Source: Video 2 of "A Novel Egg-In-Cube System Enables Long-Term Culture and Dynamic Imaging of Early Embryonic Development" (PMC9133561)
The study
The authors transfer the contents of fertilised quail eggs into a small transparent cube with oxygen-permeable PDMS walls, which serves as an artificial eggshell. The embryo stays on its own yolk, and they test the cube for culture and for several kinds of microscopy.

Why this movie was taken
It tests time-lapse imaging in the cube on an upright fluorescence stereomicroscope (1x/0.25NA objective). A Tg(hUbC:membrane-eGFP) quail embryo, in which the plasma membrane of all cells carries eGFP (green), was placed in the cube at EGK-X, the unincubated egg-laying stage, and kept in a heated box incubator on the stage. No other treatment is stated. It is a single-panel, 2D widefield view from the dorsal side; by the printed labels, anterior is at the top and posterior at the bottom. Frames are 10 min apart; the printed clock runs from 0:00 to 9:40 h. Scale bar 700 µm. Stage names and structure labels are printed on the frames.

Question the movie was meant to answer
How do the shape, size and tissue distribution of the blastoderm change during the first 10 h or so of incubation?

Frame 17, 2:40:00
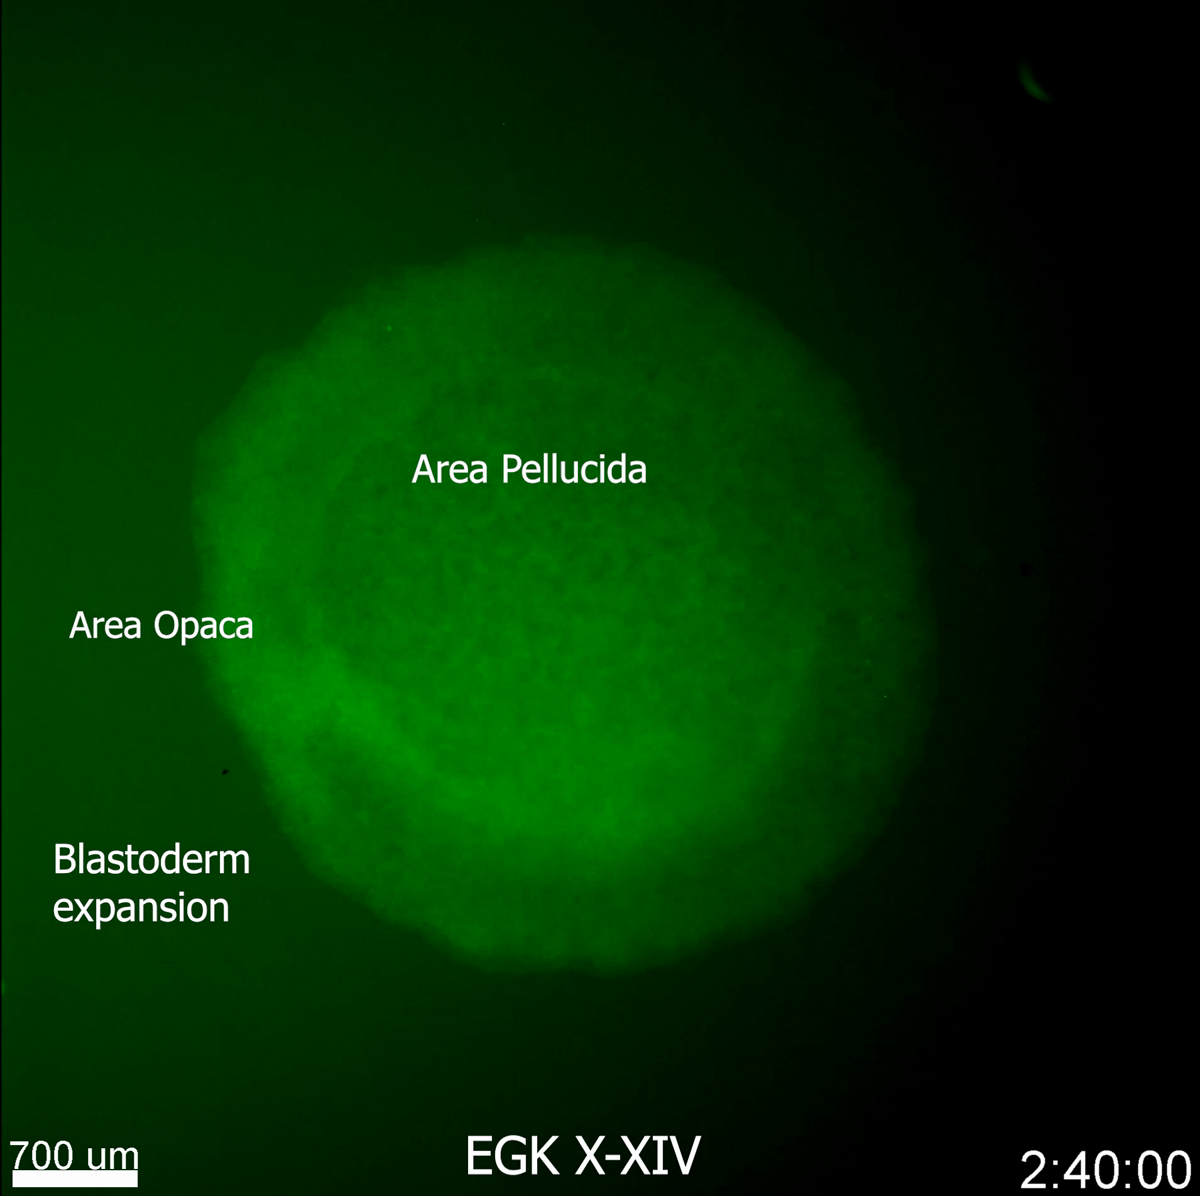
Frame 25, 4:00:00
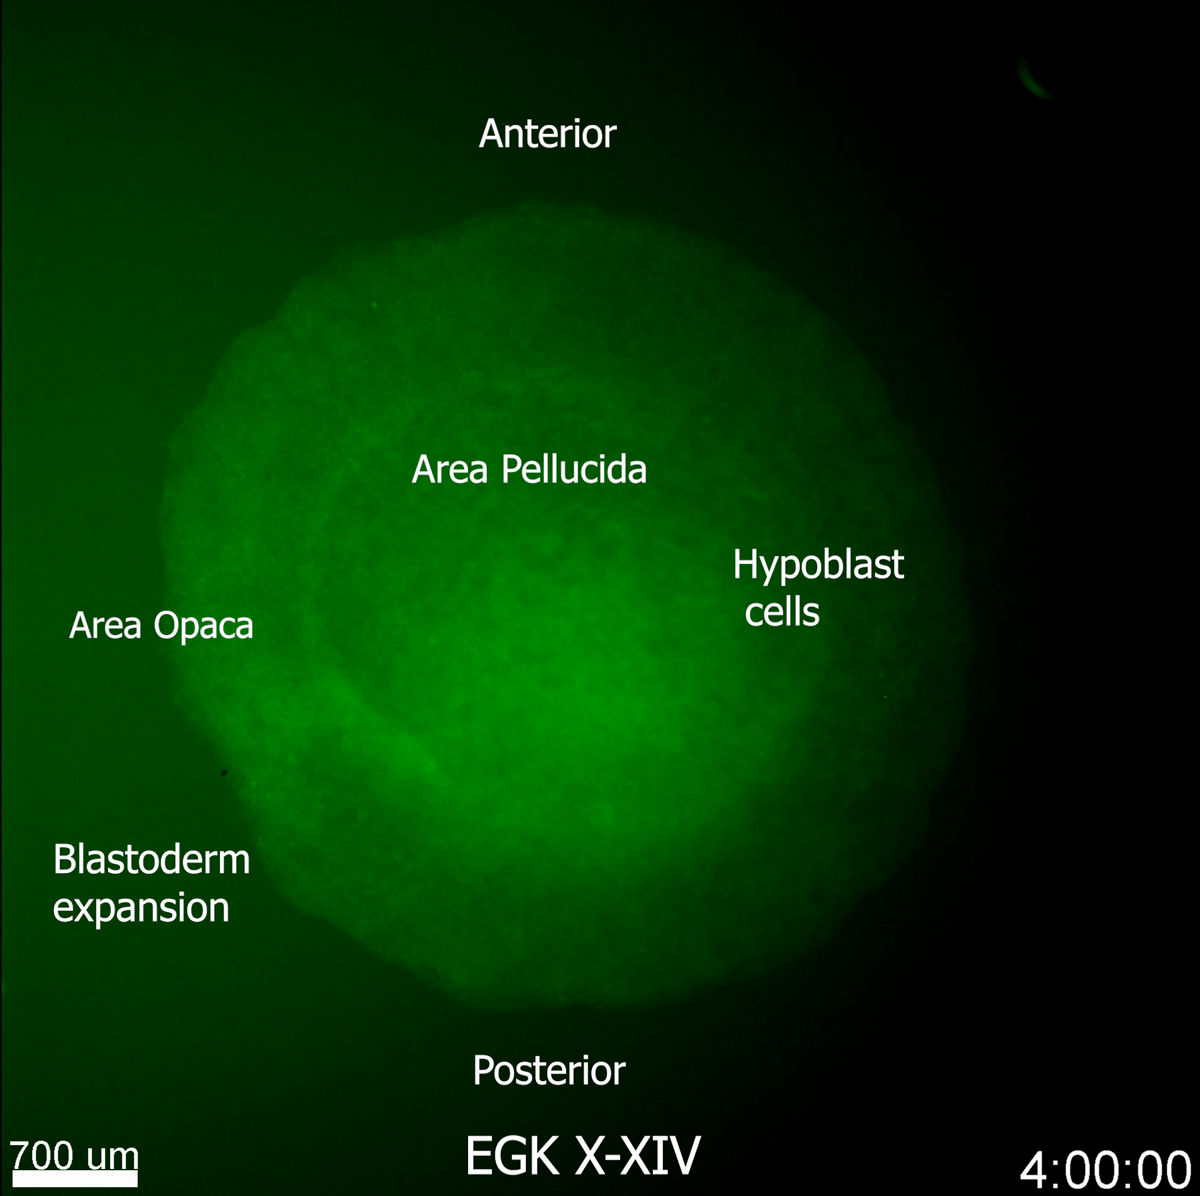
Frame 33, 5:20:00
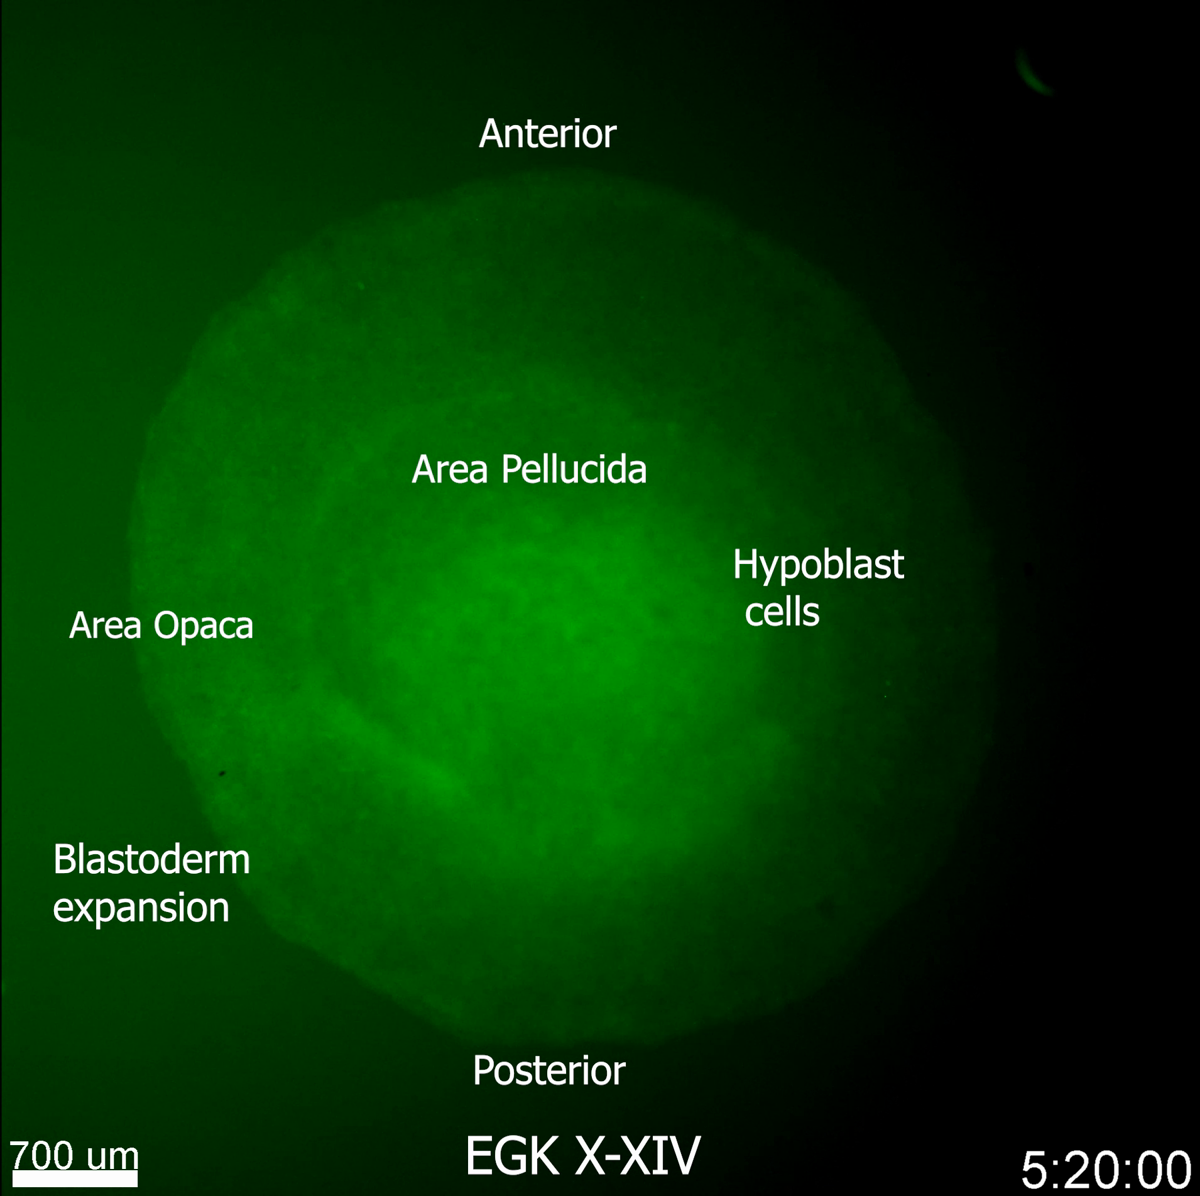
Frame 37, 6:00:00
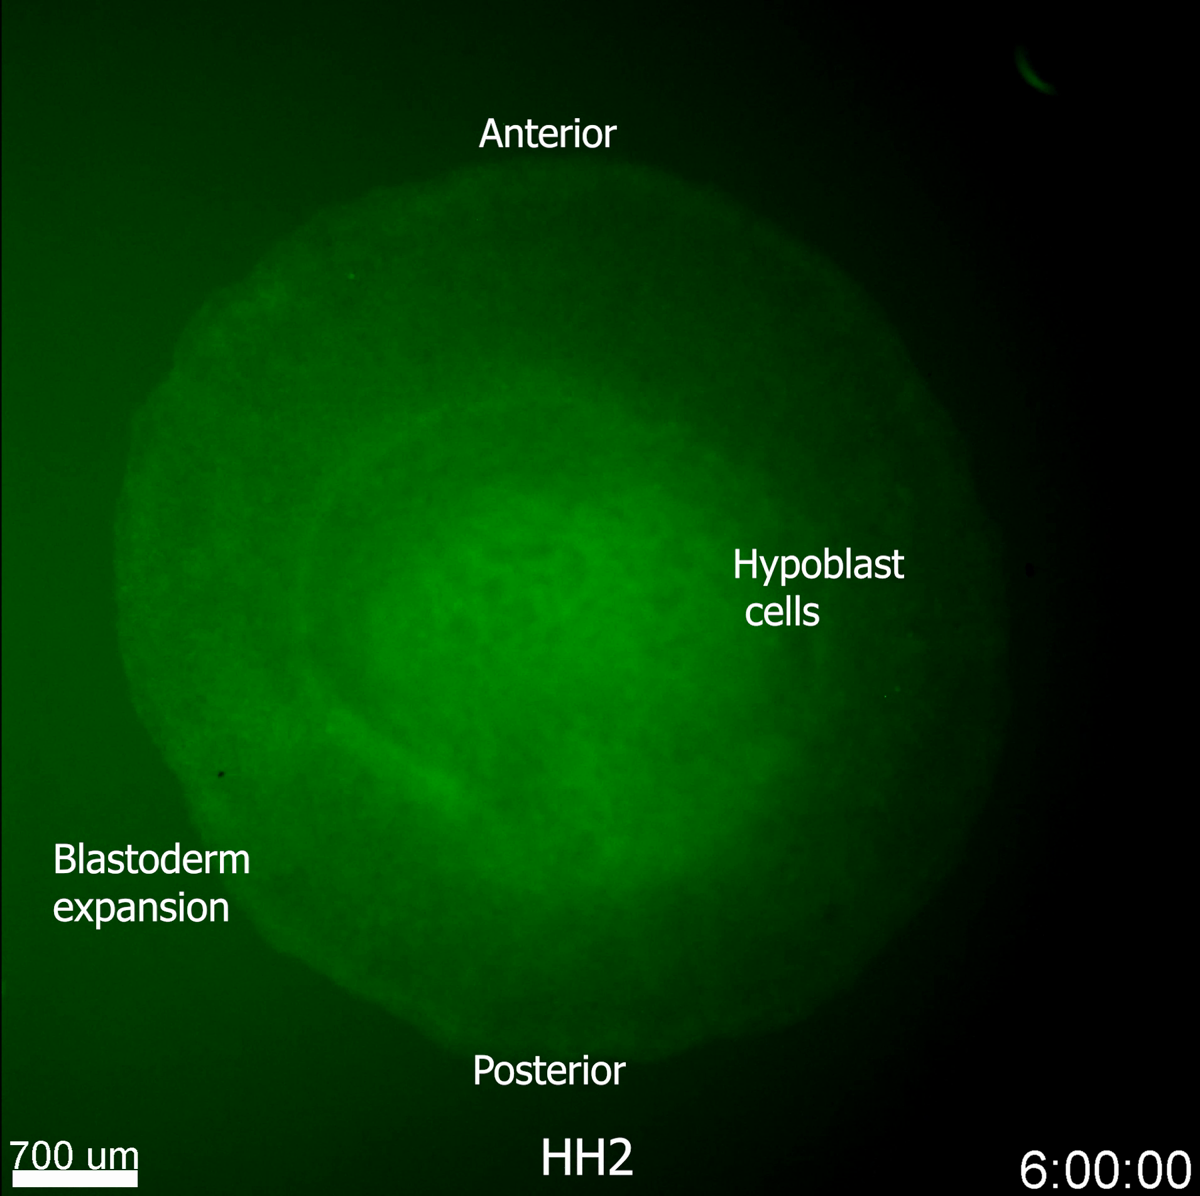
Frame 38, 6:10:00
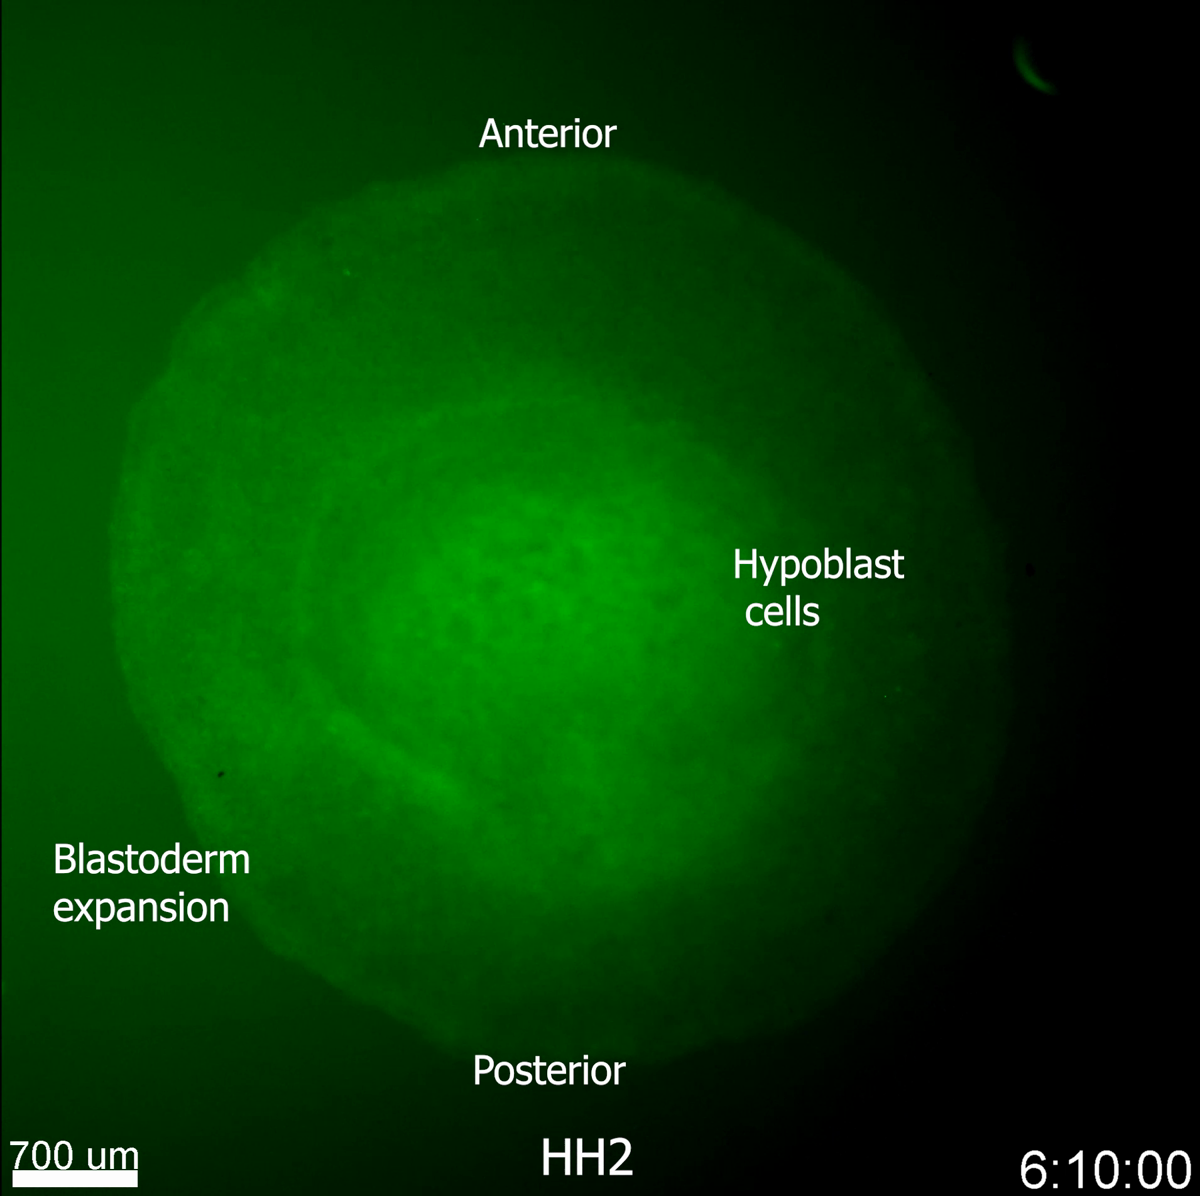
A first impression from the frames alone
Counter-rotating tissue flow starts hours before a streak can be seen, peaks before it sharpens, then fades as it matures. Seen: midline tissue begins moving forward, and flank tissue backward, at about 1:40-2:20. A faint wedge appears only at about 6:00 and a rod at 6:40-7:20. My notes put the peak at about 2.7 µm/min (4:00-5:20), falling to about 1 µm/min by 9:40. Opposite directions within one disc exclude drift. Established: chick embryos show polonaise movements around streak formation. Inference: the streak is not needed to start the flow, and the flow may weaken once the converging tissue is committed to the streak or its posterior supply runs low. The long lead and the decline in an intact quail embryo on its own yolk deserve measurement. The moving layer is unknown.

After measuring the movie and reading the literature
Quail embryo swirl peaks before streak shows
In two of two quail embryos, mirror-image tissue swirls began and grew strong hours before the primitive streak could be seen, and in one of the two they then lost about three-quarters of their rotation while the streak kept strengthening.

Two tests that matter most cannot be run here: no marker shows whether streak cells exist when flow starts, and a 2D widefield view cannot separate epiblast from hypoblast. A third came out against a general claim: the later fall does not robustly repeat in the second embryo.

Bird embryos are known to turn in two mirror-image swirls, the polonaise movements, around the time the primitive streak forms. The first reader said that here the swirl starts hours early, peaks before the streak sharpens and then fades. For this movie the pixels agree. Opposite rotation on the two sides is near zero at 0.4 h, clear by 1.4-2.1 h, greatest near 4 h and about a quarter of that by 9.1 h. A second method agrees, and known vortices inserted into early and late frames are recovered accurately. The embryo's outer edge advances at a steady 2.2-2.5 µm/min from 3 to 8 h, so the fade is not general slowing. Sustained streak contrast starts to rise at about 5.3 h.

Not every measure fits as neatly. The midline median speed peaks at 6.1 h, the two flanks peak at different times and the left rebounds. Late midline speeds by optical flow are higher than by PIV. A small bump in midline contrast appears near 3 h, about when the legend reports a short streak. If that is the streak, the peak does not lead it, though flow onset still does.

In the second embryo the rise repeats, with the streak placed by the authors at about 9 h. With all detected spots rotation seems to fall by a third; with equal spot numbers it plateaus. So the early rise holds in 2 of 2 embryos and the fade in 1 of 2.

The interpretation is partly supported. Flow without a visible streak is seen. Flow without streak-fated cells, the moving layer, and commitment or exhausted supply as the cause of the fade are untested; a takeover of the image by hypoblast remains possible.

The source paper reports polonaise by 1 h and through the first 4 h, but no speed curve in the text, Fig. 2, Fig. 5 or Supplementary Fig. 5. The nearest paper opened, PMC11831138, already shows chick flow beginning before the streak and later changing to inflow; PMC11087055 shows that it can begin with a diminished streak. What remains new is one measured quail curve with a steep fade.

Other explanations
1) Layer exchange: slower hypoblast texture takes over late. For: the bright mottled patch moves into an anterior crescent, and some windows show two near-equal correlation peaks. Against: fine and coarse curl both fall, on both sides. 25-30%; not excluded by 2D widefield.
2) Measurement bias from late blur. Against: injected vortices recovered equally in early and late frames. Below 5%.
3) Drift or expansion. Against: opposite curl on the two sides. Below 2%.
4) Cooling, light damage or general slow-down. Against: edge speed steady, streak contrast rising. About 5%.
5) Streak tissue present earlier but not visible. For: the legend's short streak at about 3:20, PS label at 5:00 in Fig. 2, a small contrast bump at about 3 h; mesendoderm is specified in the posterior sickle first (PMC7511600). Flow onset at 1.1-1.8 h still precedes all of these, but the lead of the peak over streak formation would vanish. Cannot be excluded without a marker.

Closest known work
Nearest: PMC11831138 (opened, passages; Asai 2025, chick). Same: PIV and vorticity, flow begins before the streak, 0-2 h transient, stable vortices from 3-4 h, later shift from rotation to flow toward the midline. Differs: thresholded vortex area grows through 10 h, right side dominant; chick in New culture. Area and mean curl are different measures, so this is not a direct contradiction.
PMC11087055 (opened, passages; chick): polonaise initiation and early phase persist when streak formation is diminished; duration 6.5 h in controls, 2.2 h after mitotic arrest; vortices 'more robust' with time.
PMC12137940 (opened, passages; chick): sustained vortical flows at HH4.
PMC10699781 (opened, passages): model of HH1-HH3 flows.
PMC7511600 (opened, passages): review of epiblast flow.
PMC2868022 (search abstract only).
Left as new: a measured rotation curve against streak contrast in one quail embryo on its yolk, with a fall to about a quarter of peak. Other quail flow studies, for example the Saadaoui 2020 paper cited by the source, were not opened, so novelty is limited by this search.

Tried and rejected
Repeat of the fall in embryo 2: appeared with all spots, not robust at equal spot number; withdrawn. First PIV returned no output. First injection test was flawed because shifts were added to real motion near the search limit, and under-recovered; replaced by clean shift and vortex tests. Early edge trackers failed; the corrected left-edge tracker worked. Debris tracking for drift was unreliable. Two-layer test was inconclusive: dominant peak in most midline windows, near-equal peaks in several others. Left-right difference not interpreted because Fig. 2 and the movie are mirror images. Streak tip by half-maximum advances about 1.9 µm/min at 7.7-9.3 h against 0.6-0.8 by PIV there, but this depends on a brightness threshold and optical flow gives higher late midline speeds, so it is not claimed.

